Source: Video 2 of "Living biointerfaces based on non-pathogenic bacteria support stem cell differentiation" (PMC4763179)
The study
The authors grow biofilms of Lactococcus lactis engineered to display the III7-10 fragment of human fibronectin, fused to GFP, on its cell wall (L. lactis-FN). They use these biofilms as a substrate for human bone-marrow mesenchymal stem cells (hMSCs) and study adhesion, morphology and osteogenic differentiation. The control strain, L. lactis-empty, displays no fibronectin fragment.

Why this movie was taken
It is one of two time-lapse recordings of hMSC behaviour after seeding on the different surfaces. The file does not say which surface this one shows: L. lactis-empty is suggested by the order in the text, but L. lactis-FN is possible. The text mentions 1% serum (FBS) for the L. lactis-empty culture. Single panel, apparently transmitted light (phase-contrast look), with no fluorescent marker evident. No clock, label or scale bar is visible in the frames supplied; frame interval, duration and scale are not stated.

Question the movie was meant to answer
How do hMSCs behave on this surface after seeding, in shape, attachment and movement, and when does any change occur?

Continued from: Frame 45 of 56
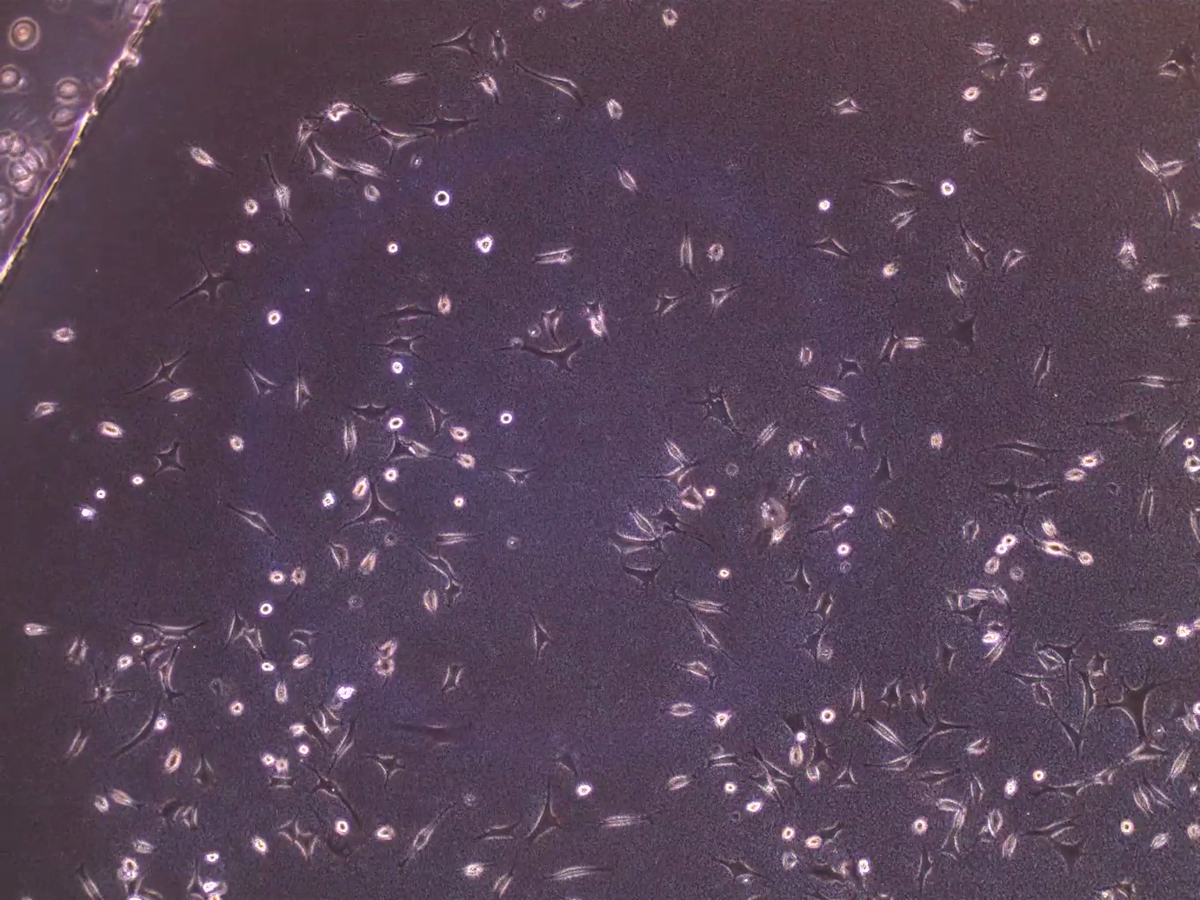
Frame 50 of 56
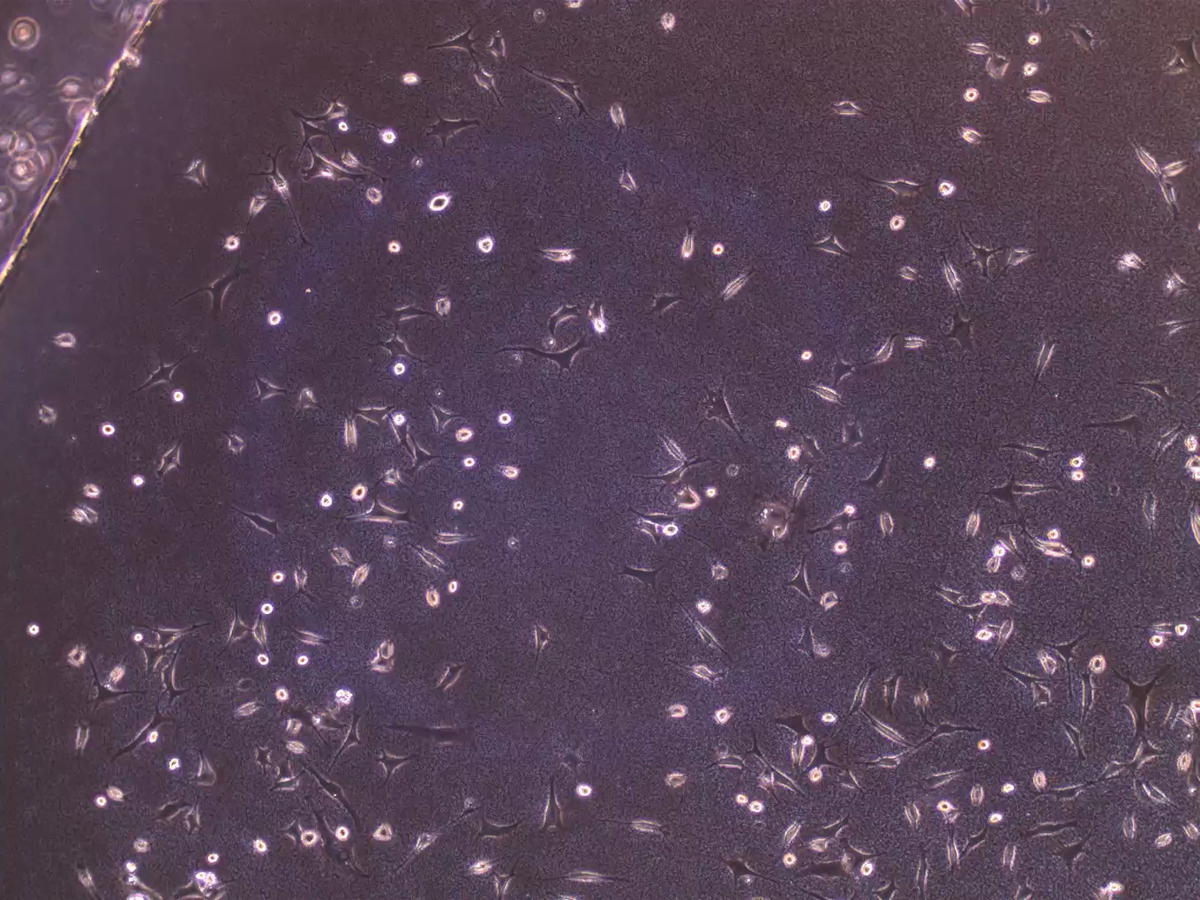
Rounding now slightly outpaces recruitment: bright round cells rise from about 65 to 72, while most stem cells stay spread. Spread or ragged cells have become compact bright spheres at far left, at upper right and in the central cluster. The arching upper-left chain has partly come apart, with bright round bodies where pointed cells lay, so contact with neighbours did not secure them. Actomyosin tension may be exceeding weakening integrin attachments; declining health or changes in the living biofilm could do the same.

Loss is not universal. The lower-right star keeps its arms while its body narrows, an upper-right spindle has broadened into a star, and an oval cell at upper left has spread into a small triangle. At lower left, both halves of the former doublet have flattened into pointed cells, which completes the sequence expected of a division: sphere, capsule, pair, respreading. Ligand is therefore still usable, even by cells starting again from the rounded state.

Most cells barely change at first, then many change together. The companion recording shows the same pattern over these frames, so the last step probably covers more real time, and the rate of rounding cannot be read from frame number. Late rounding does not by itself point to L. lactis-empty.

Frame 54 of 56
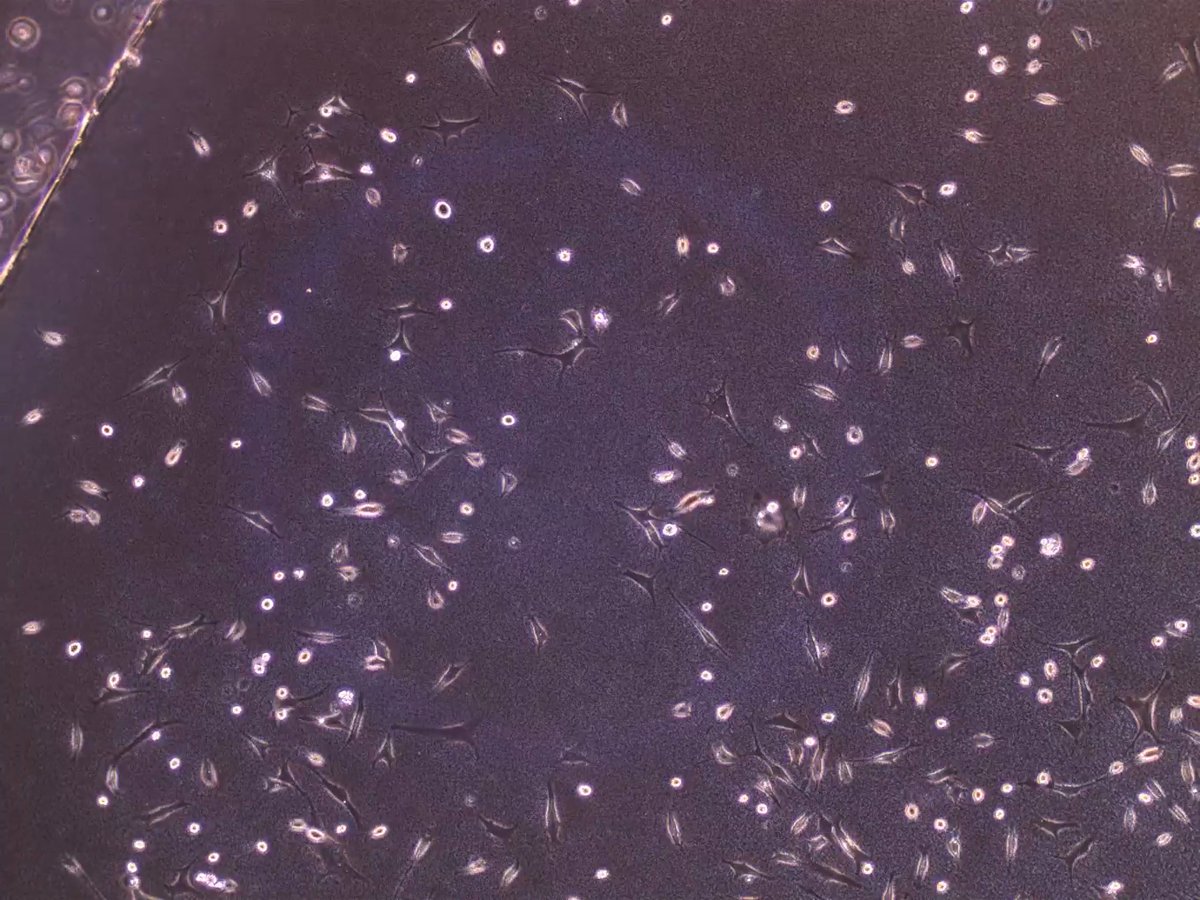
Rounding now clearly outpaces spreading, with bright round cells rising from about 72 to 101, and some cells that let go look unhealthy. A spindle in the upper centre and another at bottom centre have become spheres, while beside the lower-right star a spindle and its ragged neighbour are replaced by two spheres. One rounded cell right of centre stretched into a spindle and then became a sphere again, so its new adhesions failed to mature, perhaps because ligand or integrin clustering was too weak.

A spindle and sphere to the right draw into one bright body, which then turns lobed like a raspberry; a pointed cell in the upper centre does the same. This fits blebbing, as a contractile cortex tears free of the membrane in stressed or dying cells, though tight clumping could look alike.

Adhesion is not abolished: the large star keeps its arms, and an upper-left sphere turns ragged. In the companion recording many cells that never spread are lobed at the same frames, so lobing does not require detachment. Poor health shared by both cultures could explain it, perhaps from lactic acid, which accumulates around L. lactis supplied with sugar and harms these stem cells (PMC7061548). Acidity is not reported here.

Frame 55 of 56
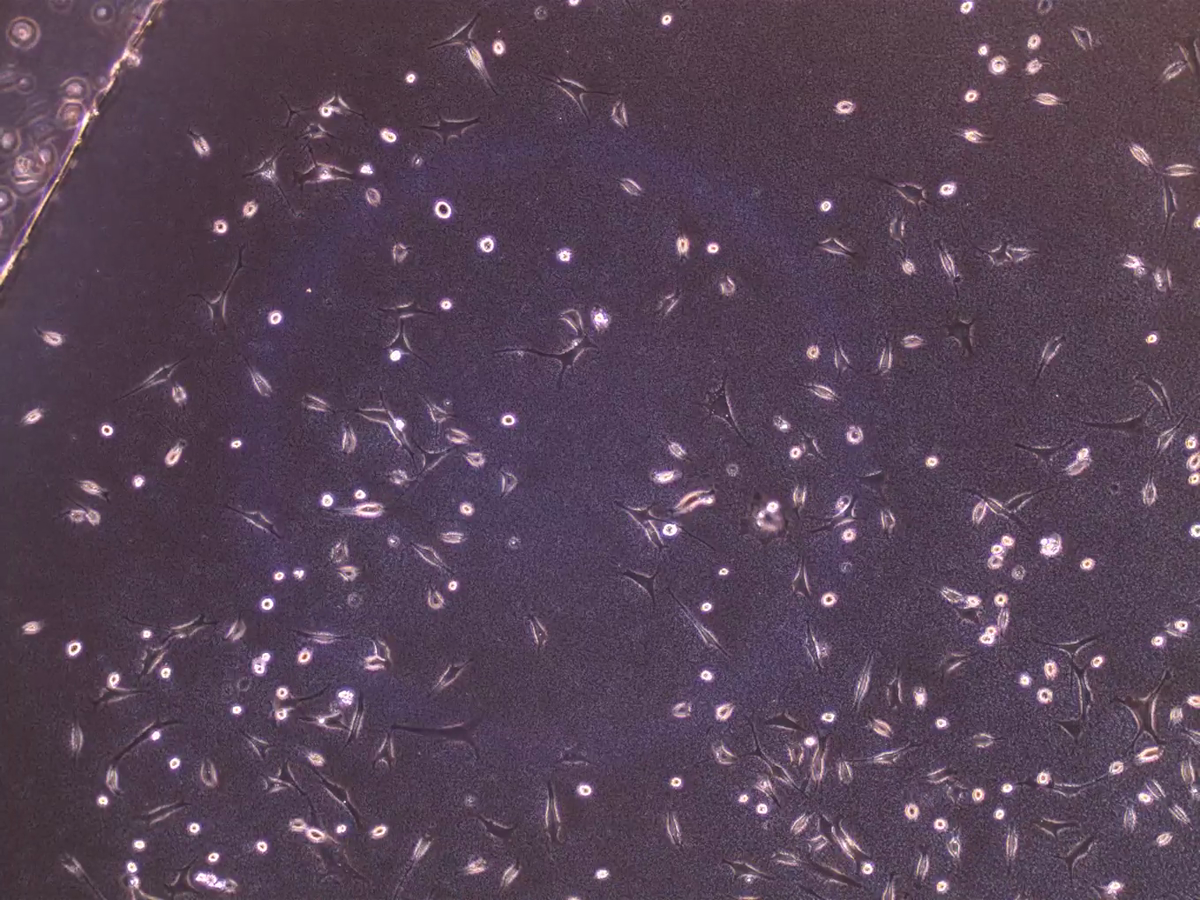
The stem cells do nothing new here, because frame 55 repeats the image shown at frame 54. Long-armed stars, spindles and round cells keep their shapes and places, and even weakly held spheres shift by less than a hundredth of a cell diameter, although they moved measurably between earlier images. The stillness therefore does not show that detachment has stopped, that the remaining adhesions have stabilised, or that the lobed cells in the upper centre and to the right are inactive.

The recording ends on a mixed population of anchored and rounded cells. It still holds many more stars and spindles than the companion recording, whose cells remain mostly round, so the surface here is the more adhesive one and is probably L. lactis-FN.

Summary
Human mesenchymal stem cells attach by engaging adhesive ligands through integrins, flatten by actin-driven protrusion, and polarise as myosin tension pulls on the adhesions. Releasing that grip rounds them again. This is known from other work; only cell shape is visible here. Times are frame numbers, because real time is unknown. The file holds only 23 distinct images, each shown for two or three frames.

At frame 1 most cells were bright spheres, about 182. From frames 4 to 16 cells flattened one by one, and the round count fell to about 76. Spindles and stars lengthened to about frame 30, while other flattened cells clearly rounded from about frame 21. The round count levelled at 50 to 60 between frames 30 and 42, rose slightly to 72 by frame 50, then to about 101 by frame 54, when some rounded cells were lobed, suggesting stress or death. Frame 55 repeats frame 54 and holds a mixture, including a long-armed star near the lower right. At least two spheres on the left probably divided: each became a doublet at frames 26 to 30, and both halves respread by frames 50 to 54. Several cells that rounded from a spread shape never split, so loss of grip explains those better than mitosis. Excess contractility, weak ligand, biofilm changes and poor health all remain possible causes.

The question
Stem cells on this surface attach and spread unsynchronously, mostly in place: spheres predominate at frame 1, and spindles and stars are common by frame 16 and longer by frame 30. Directed migration is not evident; early displacement is mainly passive drift of round cells, and it occurs on both surfaces. Spreading is reversible, with individual rounding from about frame 21 and a net shift towards rounding that begins near frame 45 and is strong only from frames 50 to 54, though many cells remain spread. When these changes occur in hours cannot be stated, because sampling is unknown and uneven: in both recordings cells move little from frame 45 to 47 and much more from 47 to 50.

The file does not name the strain, but the companion recording is informative. Its cells remain mostly round, about 161 bright spheres at frame 1 and 122 at frame 56, with very few spindles. The surface here is therefore far more adhesive and is probably L. lactis-FN. In related work, blood stem cells also adhered more strongly to L. lactis-FN than to L. lactis-empty biofilms (PMC11469072). Different serum levels could still contribute, so this is an inference rather than proof.

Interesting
Neighbouring cells hold on very differently: the lower-right star keeps its arms while nearby cells round. Patchy ligand or differing integrin levels could explain this. I am confident of the difference, not the cause. Mapping fibronectin, α5β1 and paxillin beneath tracked cells, with traction imaging, would test it.

Some rounded cells become lobed, including one to the right at frames 54 and 55. Lobed cells are also common late in the companion recording, among cells that never spread, so detachment is not needed for lobing. A stress shared by both cultures is plausible, for example lactic acid, which L. lactis makes and which harms these cells (PMC7061548). My confidence that they are unhealthy is moderate, and in the cause low. Annexin V, a viability dye, medium pH and bacterial density followed over time would tell.

The probable divisions show daughters regaining adhesion on the biofilm. My confidence is moderate, because no neighbour was lost but no chromosomes are visible. A DNA dye would settle it.

Beyond the edge in the upper-left corner, cells stay round in outline from frame 1 to 55. They could lie on a less adhesive surface, or float at another height. My confidence is low because they are out of focus. Refocusing there and staining for bacteria and adhesions would tell.

